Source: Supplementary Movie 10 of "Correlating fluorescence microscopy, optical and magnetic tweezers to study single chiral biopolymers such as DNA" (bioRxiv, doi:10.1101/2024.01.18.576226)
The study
The authors built an instrument combining optical tweezers, rotating-field magnetic tweezers and fluorescence microscopy, to stretch and twist one DNA molecule while imaging it side-on. There are no cells; the DNA is a purified construct of about 15 kbp made from phage lambda DNA.

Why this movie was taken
It belongs to the experiments imaging DNA at different levels of twist. Here the DNA was overtwisted (positive supercoiling); the text cites the movie beside an example at about 1 pN. One end is held by a 5 µm anchor bead fixed to the glass, the other by a 3 µm magnetic bead in the optical trap. SYBR Gold, an intercalating dye, makes DNA fluoresce (grey). Under the protocol described, the bead is rotated without fluorescence, then paused for 1 min before a short run of 40 ms exposures. Single panel, anchor bead above, trapped bead below; the clock runs from 0.00 to 0.36 s. Red labels in the first frame are the authors'. No scale bar.

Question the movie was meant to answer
How is the fluorescence distributed along an overtwisted DNA tether, and does that distribution change over time?

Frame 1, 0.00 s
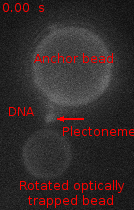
A single linear DNA molecule of about 15 kbp is held at both ends so that it cannot swivel, which fixes its linking number. Turns added by rotating the magnetic bead must therefore be stored as twist in the helix or as writhe, the coiling of its axis. In other single-molecule work, overtwisted DNA at around 1 pN first stores turns as twist, then buckles. Part of it winds around itself as a plectoneme, which relieves torque but shortens the tether. SYBR Gold reports mainly how much DNA lies at each position; intercalation also unwinds the helix, so dye binding and twist are coupled. The run asks whether the stored writhe stays put or moves.

The molecule already appears buckled: a broad, blurred patch, labelled plectoneme, lies closer to the trapped bead, with fainter DNA leading to the anchor bead. Scaled from the beads, the gap is only about 1.5–2 µm, against roughly 5 µm of contour for undyed DNA, so much of the length is probably coiled up. Because overtwist disfavours intercalation [PMC10783501], extra DNA explains the patch better than extra dye per base pair. The individual coils are unresolved, so one frame cannot exclude several plectonemes or a slack, fluctuating segment.

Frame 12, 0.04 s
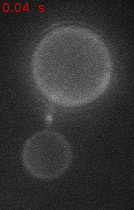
The DNA keeps its coiled region in nearly the same place over this 40 ms step, between the middle of the tether and the trapped bead. Its signal tightens from a slanted, smeared patch into a more compact spot, with dimmer DNA leading to the anchor bead and a faint link now discernible to the trapped bead. Dim DNA on both sides supports a local accumulation over a tether that is slack throughout. Where the tether meets the anchor bead, the bead itself carries a weak, diffuse brightening, which could be tether DNA or other DNA bound to the bead.

The spot is brighter, but both beads brightened by about a fifth, and allowing for that its total signal is unchanged, so this is not evidence that the plectoneme reeled in more DNA. With both ends held, the linking number should be unchanged; the tightening is probably thermal reshaping, such as the coiled arm swinging around the tether axis or pointing more along the line of sight. Less motion blur or noise could also explain it. Any displacement along the DNA is about 0.1 µm or less, too small to call sliding or hopping.

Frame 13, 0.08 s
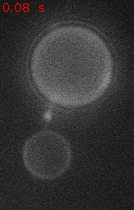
The coiled DNA drifts slightly toward the anchor bead, so the stored writhe may not be pinned in place. Its brightest point moves roughly 0.15–0.2 µm to about mid-gap. The patch broadens again and slants toward the anchor bead, where the connecting DNA looks more distinct, while the link to the trapped bead stays faint. It also gains nearly a fifth in total signal although the beads do not brighten. More DNA may have entered the coils, or a coiled arm may have swung into focus. The gap between the beads hardly changes, but that is a weak test, because the trap would let the bead move only a little if the tether exchanged some length with the coils.

Two processes could produce the shift. The plectoneme could slither, with DNA feeding in on the anchor side as it pays out on the other, which moves the coils along the sequence at constant linking number. Or its arm could simply tilt toward the anchor bead while its base stays put. In other single-molecule work plectonemes diffuse along positively supercoiled DNA [PMC10783501], and also hop by vanishing in one place while nucleating elsewhere; no separate compact spot appears here. The step is still below optical resolution and the beads' focus seems to have changed slightly, so sustained drift would be needed to favour slithering.

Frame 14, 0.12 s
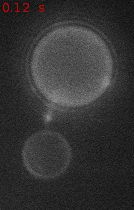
The coiled DNA does not continue toward the anchor bead. Its brightest point slips back by about 0.1 µm toward the trapped bead, still near mid-gap and without a second compact spot. This reversal gives no support to the sustained drift that would have favoured slithering: the plectoneme may simply be jiggling around a fixed base. Small diffusive slides in both directions would look the same, because steps this size are below optical resolution.

The spot loses about a tenth of its signal and keeps a compact core, with a dimmer tail leaning toward the anchor bead. At the same time the diffuse signal around the anchor end of the tether grows by roughly a quarter. A coiled arm changing its tilt would fit both changes, but so would an independent DNA molecule attached to the bead that swings into view. The gap is essentially unchanged, so there is no direct sign of a large exchange of length between the plectoneme and the stretched DNA, and most of the excess linking number could still sit in the one compact coiled region.

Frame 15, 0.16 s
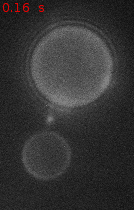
The plectoneme persists as one compact coiled region and mostly reorients. Its centre moves roughly 0.1 µm further toward the trapped bead and a similar distance sideways, across the line of the tether. Sliding along a straight tether would not produce that sideways part, whereas a coiled arm swinging around its base, or the whole slack-prone tether bowing, would. Thermal swinging therefore gains some support, although a slide combined with bowing remains possible at this resolution.

The coiled DNA also looks rounder and loses about a sixth of its signal, and its tail toward the anchor bead has faded. The arm probably points more along the line of sight or has left best focus. Release of some coiled DNA is also possible, because the gap widens by about 0.05–0.1 µm in the same step, as a lengthening tether would allow; thermal motion of the trapped bead could do the same. Meanwhile the diffuse signal at the anchor end shifts about 0.3 µm sideways, to lie under the bead and off the straight line of the tether. A tensioned tether should not wander so far, so this haze is probably a swinging arm or separate DNA bound to the bead.

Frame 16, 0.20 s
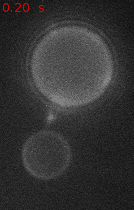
The overtwisted DNA still holds writhe in one compact coiled region, which again reverses direction, moving about 0.1 µm back toward the anchor bead, with only a slight sideways shift. Its core widens into a slanted patch, and faint DNA trails from it toward the trapped bead. The plectoneme has probably tilted or extended rather than gained many turns, since both its total signal and the bead gap change little. The diffuse signal under the anchor bead remains, off the tether line.

These back-and-forth steps keep the coils within a few tenths of a micrometre around mid-gap, as expected for thermal motion without a driving force. An arm swinging about a fixed base fits, but so does a base sliding randomly over short distances. An arm holding a few micrometres of DNA, folded back on itself, would probably reorient over roughly the 40 ms exposure, so each frame may partly average its poses. The fading at 0.16 s therefore need not mean lost coils, although the small recovery in brightness is close to frame-to-frame noise.

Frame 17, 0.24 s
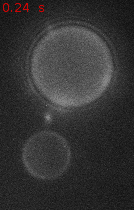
The plectoneme swings sideways again while staying at nearly the same level along the tether. Its centre moves about 0.15 µm across the tether line with almost no net travel toward either bead, and the slanted patch contracts into a rounder spot. The DNA leading to the anchor bead becomes harder to trace, and a faint link to the trapped bead remains. The haze under the anchor bead stays broad and off the tether line.

Sliding along a straight tether would not move the coils this way, so a flexible arm pivoting at its base is the better explanation. Bowing of the whole tether now looks weaker: if the force is near 1 pN, thermal bowing at mid-gap should be only about 0.04 µm. That assumes the cited force applies here, and it does not exclude small slides of the base.

The rounding probably reflects a more end-on or compact pose, though a slight focus change could contribute. The spot's total signal changes by no more than noise, so nothing indicates that coils were gained or lost in this step.

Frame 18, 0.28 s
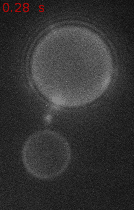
The compact coiled region persists, while the diffuse DNA signal already present at the anchor end condenses into a bright patch on the bead rim. The plectoneme's centre barely moves and its signal is unchanged within noise, and a brighter band of DNA now leads obliquely from it toward the patch. The patch is nearly 1 µm across and much sharper than the haze of the previous frame, but the total signal around the anchor end rises only slightly. Much of the dyed DNA was therefore probably there already and has gathered up or come into focus. The display saturates in the patch, so some real gain could be hidden.

A second plectoneme, or writhe transferred to the anchor end, could gather DNA there; in other work plectonemes nucleate and vanish at different sites along one molecule [PMC6301789]. However, the original spot shows no matching loss in this step, and the patch lies about 0.5 µm to the side of the straight line continued from the trapped bead through the spot, which is an odd place for coils on a tensioned tether. A different DNA molecule attached to the anchor bead is the simpler explanation. In another recording from this study the bead carries several such molecules, seen as rim patches that brighten, fade and swing between 40 ms frames. The plectoneme's own arm reaching that way is a third possibility.

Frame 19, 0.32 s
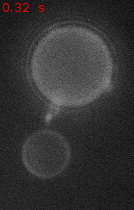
The plectoneme keeps its place while the condensed DNA at the anchor end spreads outward. The patch on the bead rim dims, but the DNA between it and the plectoneme becomes broader and brighter, so the total signal on the anchor side hardly changes. The material has moved off the rim into the gap rather than vanished. The plectoneme itself is slightly brighter and stretches into a slanted spot pointing toward the anchor bead, without clear travel of its centre.

This looks more like flexible DNA swinging or extending within 40 ms than like a plectoneme hopping out and back, although a brief hop cannot be ruled out at this frame rate. The swinging DNA could be the plectoneme's arm, or a separate molecule attached to the anchor bead whose image overlaps the tether. The second is plausible because the anchor bead also carries a fluctuating bright region on its rim far from the tether, which now bulges slightly outward and cannot be tether DNA. The trapped bead sits about 0.03 µm nearer the anchor bead, which is within its thermal jitter, so no large change in stored coils is shown.

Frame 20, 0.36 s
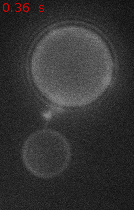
The overtwisted DNA ends the run with writhe still in one coiled region, which reverses direction again. Its core moves about 0.15 µm toward the anchor bead, rounds from a slanted streak into a broader spot, and gains about a fifth in signal. Over the last three steps the trapped bead has also moved steadily nearer the anchor bead, by about 0.1 µm in all. The plectoneme may therefore have taken up some stretched DNA: once DNA has buckled, its extension fluctuates mainly by exchanging length between stretched and coiled parts [PMC9802373]. Thermal motion in the trap, or overlap with the DNA beside the spot, could also explain it.

The dimmer DNA beyond the spot now runs obliquely beside the anchor bead, at an angle to the faint link reaching the trapped bead. It carries about as much signal as the anchor-end DNA of the last two frames, so it is probably the same material swung further from the rim. Tensioned DNA should be nearly straight, so this is either the plectoneme's own arm or a molecule tethered only to the bead. Neither reading requires writhe to have been transferred to the anchor end.

Over 0.36 s, then, fluorescence stays unevenly distributed: the compact coils change shape and shift a few tenths of a micrometre without sustained travel, while looser DNA near the anchor bead is redistributed. Thermal reorientation of one plectoneme, with small exchanges of length or slides of its base, is the simplest explanation. Brief unresolved hops remain possible.

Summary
Because both ends are held, one overtwisted DNA molecule keeps its linking number and must store the excess turns as twist or as writhe. At 0.00 s it already appears buckled: a blurred patch, labelled plectoneme by the authors, sits in a gap of about 1.6 µm (scaled from nominal bead sizes), although the undyed contour would be about 5 µm. Over the next 0.36 s the coils shift a few tenths of a micrometre and reverse repeatedly, toward the anchor bead by 0.08 s, back at 0.12–0.16 s, and toward it again at 0.20 and 0.36 s. Sideways shifts, as at 0.16 and 0.24 s, suggest a flexible arm swinging thermally about its base, though small slides remain possible. Looser dyed DNA lies at the anchor end from the start. It spreads sideways under the bead at 0.16–0.24 s, condenses into a patch at 0.28 s, and swings out as an oblique streak by 0.36 s with little change in total signal. The gap varies by about 0.1 µm and shortens by that amount from 0.24 to 0.36 s. Some DNA may have entered the plectoneme then, but the gap is a weak gauge: in a companion recording of a longer DNA, losing three plectonemes after a nick moved the trapped bead by only about 0.1–0.2 µm.

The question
The movie answers this partly. SYBR Gold fluorescence is clearly uneven: every frame shows one main spot in the gap, near mid-gap from 0.08 s, with dimmer DNA beside it. This is best explained by local accumulation of coiled DNA; in the companion recording such spots vanish after a nick. The distribution does change: the spot shifts and reshapes (0.08, 0.20, 0.36 s) and its signal varies by about a third between its dimmest and brightest frames, while the anchor-end DNA is redistributed, but the spot shows no sustained travel. The cause is less clear. Swinging, short slides, exchange of length and focus changes all fall near optical resolution, and the 0.28 s patch does not establish hopping. The movie has ten frames of one molecule and no relaxed control or torque record of its own, so it cannot give a diffusion rate or plectoneme number.

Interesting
At 0.36 s a faint streak about 1 µm long leaves the spot obliquely beside the anchor bead. It could be the plectoneme's arm, since 3 µm of coiled DNA folded back on itself could reach that far, or a DNA molecule attached only to the bead. Other recordings of this study show such bead-bound DNA fluctuating in just this way, and in one case outlasting the tether. Confidence in either is low to moderate. Raising the force should shorten an arm and removing the turns should abolish it; bead-bound DNA would ignore both.

The patch at 0.28 s could be brief nucleation of a second plectoneme, but DNA already at the anchor end condensing or coming into focus seems likelier, because the spot loses no matching signal and the patch lies off the tether line. Confidence in hopping is low. Faster imaging without display saturation, anchor beads without a tether and torsionally relaxed tethers would test it.

The spot tends to be brighter when the beads are closer, as at 0.36 s compared with 0.16 and 0.24 s. This would fit DNA passing between stretched and coiled parts, but nine frames with an exception at 0.28 s make confidence low. A longer run with the force recorded would test it.

The coils stay within a few tenths of a micrometre of mid-gap. This may reflect slow sliding, pinning by sequence, bend or dye, or simply the short run; in the companion recording three plectonemes also kept their places for about 0.8 s. Confidence is low. Longer recordings, repeated unwinding and rewinding, flipped constructs and lower dye would separate these.

